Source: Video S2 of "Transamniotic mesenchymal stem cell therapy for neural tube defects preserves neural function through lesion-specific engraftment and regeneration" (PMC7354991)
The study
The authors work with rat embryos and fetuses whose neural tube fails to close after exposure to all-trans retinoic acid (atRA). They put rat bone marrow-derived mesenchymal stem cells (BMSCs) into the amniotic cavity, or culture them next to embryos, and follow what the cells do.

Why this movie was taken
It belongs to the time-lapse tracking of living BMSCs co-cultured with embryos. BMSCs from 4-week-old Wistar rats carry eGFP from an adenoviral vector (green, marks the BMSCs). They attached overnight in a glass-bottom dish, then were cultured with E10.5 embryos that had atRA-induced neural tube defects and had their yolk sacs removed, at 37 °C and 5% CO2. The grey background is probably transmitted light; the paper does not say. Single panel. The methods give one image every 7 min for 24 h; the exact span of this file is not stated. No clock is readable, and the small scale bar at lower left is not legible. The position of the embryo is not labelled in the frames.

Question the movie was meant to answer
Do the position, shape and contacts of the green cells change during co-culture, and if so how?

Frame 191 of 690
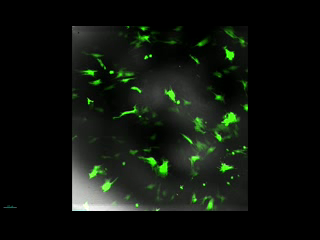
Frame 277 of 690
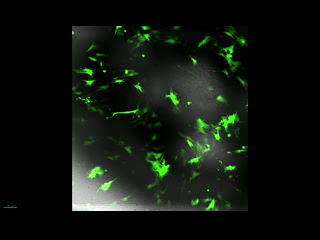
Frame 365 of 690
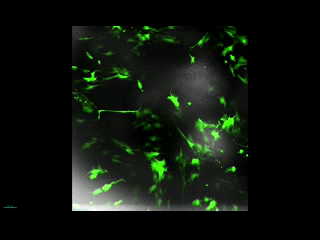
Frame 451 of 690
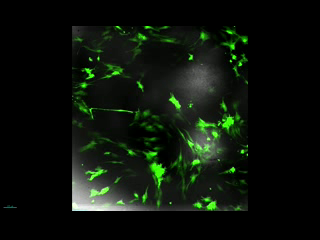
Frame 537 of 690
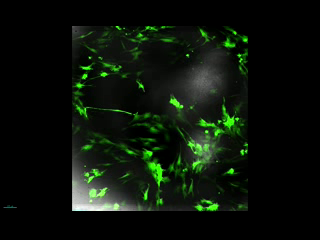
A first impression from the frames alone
Faint labelled bodies form a ladder of roughly parallel rungs, which later gives way to arcs. Seen: a few dim, blurred spots are there early. From about frame 255, and clearest at 373-451, several short bodies lie one above another, all elongated the same way and with fairly regular spacing by eye. By 530 they look more like continuous curved bands. Inference: BMSCs may be settling in a repeated relief, such as grooves between somites of an E10.5 embryo, or aligning across a curved tissue edge. Ordinary side-by-side packing of spindles below or above focus is the simpler reading. Segmented embryonic autofluorescence is also possible. The notes mention faint spindles and arcs but not this stacking.

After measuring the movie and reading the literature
Stem cells form loosely parallel rows
In one patch of one film, dim stem cells come to lie in a few loosely parallel rows and then arcs; 5 of the 14 bodies seen there late on can be traced back to near the start, and neither regular spacing nor a link to grooves in the embryo is shown.

Three decisive tests cannot be run: no z-stack, no segment label and no embryo-free movie exist. What follows concerns one patch of one film.

The rows are real labelled bodies, but the word ladder claims more order than the pixels show. Of 14 bodies found there at frame 511, 5 can be linked back to frame 101 and 9 cannot; those 9 may have arrived, come into focus or been too dim. The five move 1.4 to 6.3 px over about 400 frames, and one is the end of the bridge cell. Three of the five lengthen, one is unchanged and one becomes rounder. Green signal in the patch rises from 7.3 to 25.6 between frames 255 and 601 while the grey background stays low. Growing eGFP signal, spreading, arrival and focus cannot be separated.

Is the order unusual? Against windows of similar brightness, coherence is at percentiles 4 to 64 at frames 255-411, 84 and 78 at 451 and 491, then 92 and 96 at 511 and 531. So the ladder stage is ordinary and the arc stage is among the better aligned places. Shuffling body angles does not reject chance in 6 of 6 frames, with only 5 or 6 bodies. Spacing beats chance clearly in 1 of 12 frames, frame 201, before the claimed window; it is borderline in 4 and not distinguishable from chance in 7, including the three called clearest. The test finds exact ladders but has 31% power at 2 px jitter, so loose regularity stays open.

Does the embryo set the pattern? The bright patch labelled heart moves about 16 px between frames 255 and 491, more than any linked body. That argues weakly against cells riding on tissue, because the patch is a defocused shadow. No segments are seen in the grey channel. Rows lie across the neural tube axis, as somite grooves would, but arcs then follow the dark hole and join the general streaming.

The source shows the rows, undescribed, in Fig. 3E. Its Fig. S1E shows, by eye, parallel spindle streams of BMSCs without an embryo. The nearest opened paper, PMC3132757, describes MSC alignment domains and swirls.

Judgement: ordinary BMSC alignment, about 75%; help from a curved edge, about 17%; somite grooves, about 3%; the rest artefact or autofluorescence. The reader's simpler reading holds best, the groove reading gains no support, and the cause remains inferred.

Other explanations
(1) Alignment by a curved tissue edge or the rim of the dark area, about 17% (raised after the matched-window test). For: arcs bend with the dark hole; coherence percentile 92-96 at the arc stage. Against: no tissue edge is resolved there; the dark minimum rises from y 150 to 131 between frames 51 and 255 while three bodies stay. (2) BMSCs in intersomitic grooves, about 3%. For: rows lie across the neural tube axis drawn by the authors; near-regular gaps in 5 of 12 frames. Against: gaps of 4-13 px in the frames called clearest; no segments in the grey channel; the arcs break the repeat. (3) Segmental embryonic autofluorescence, about 1%. Against: separate bodies merge, lengthen in 3 of 5 and some later show bright round spots. No unlabelled embryo was available. (4) Codec, focus or display as the main cause, about 4%. Against: 5 bodies persist for 400 frames, and green rises at nearly constant background. Focus change may add to the brightening and to the 9 bodies that appear late.

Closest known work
PMC3132757 (opened) is the nearest outside paper: sheep MSC cultures and a model with cell-cell alignment domains and swirl-like patterns on plain substrates. Same: parallel spindle MSCs without tissue. Different: species, density, no embryo. What is left as new is only one example beside an embryo, with no shown role for the embryo. PMC7354991 (opened, source): same field in Fig. 3E, rows not described. PMC13616418 (abstract only): C2C12 alignment on curved surfaces, relevant to the edge rival. PMC11234378 (abstract only): confinement aligns spindle cells in the fly amnioserosa. One search on transplanted MSCs and somites returned no matching paper; that is not proof of absence.

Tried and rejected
My own first claims, narrowed: that the rungs as a whole were resident from frame 101 (only 5 of 14 trace back), that bodies moved 4 px or less (1.4-6.3 px), that they elongate in place (3 of 5), and that alignment is ordinary throughout (percentile 92-96 at 511-531). Codec grid, duplicates and drift as causes. Ladder with the dense clump counted as a rung: CV 0.27-0.45, p 0.13-0.75, replaced by the fairer test without it. Positive controls: synthetic five-rung ladder found in 100%, 88% and 32% of trials at 0, 1 and 2 px jitter. Video S1 as a control: too coarse. Checks cropped away most of the ladder and were not used for measurement.

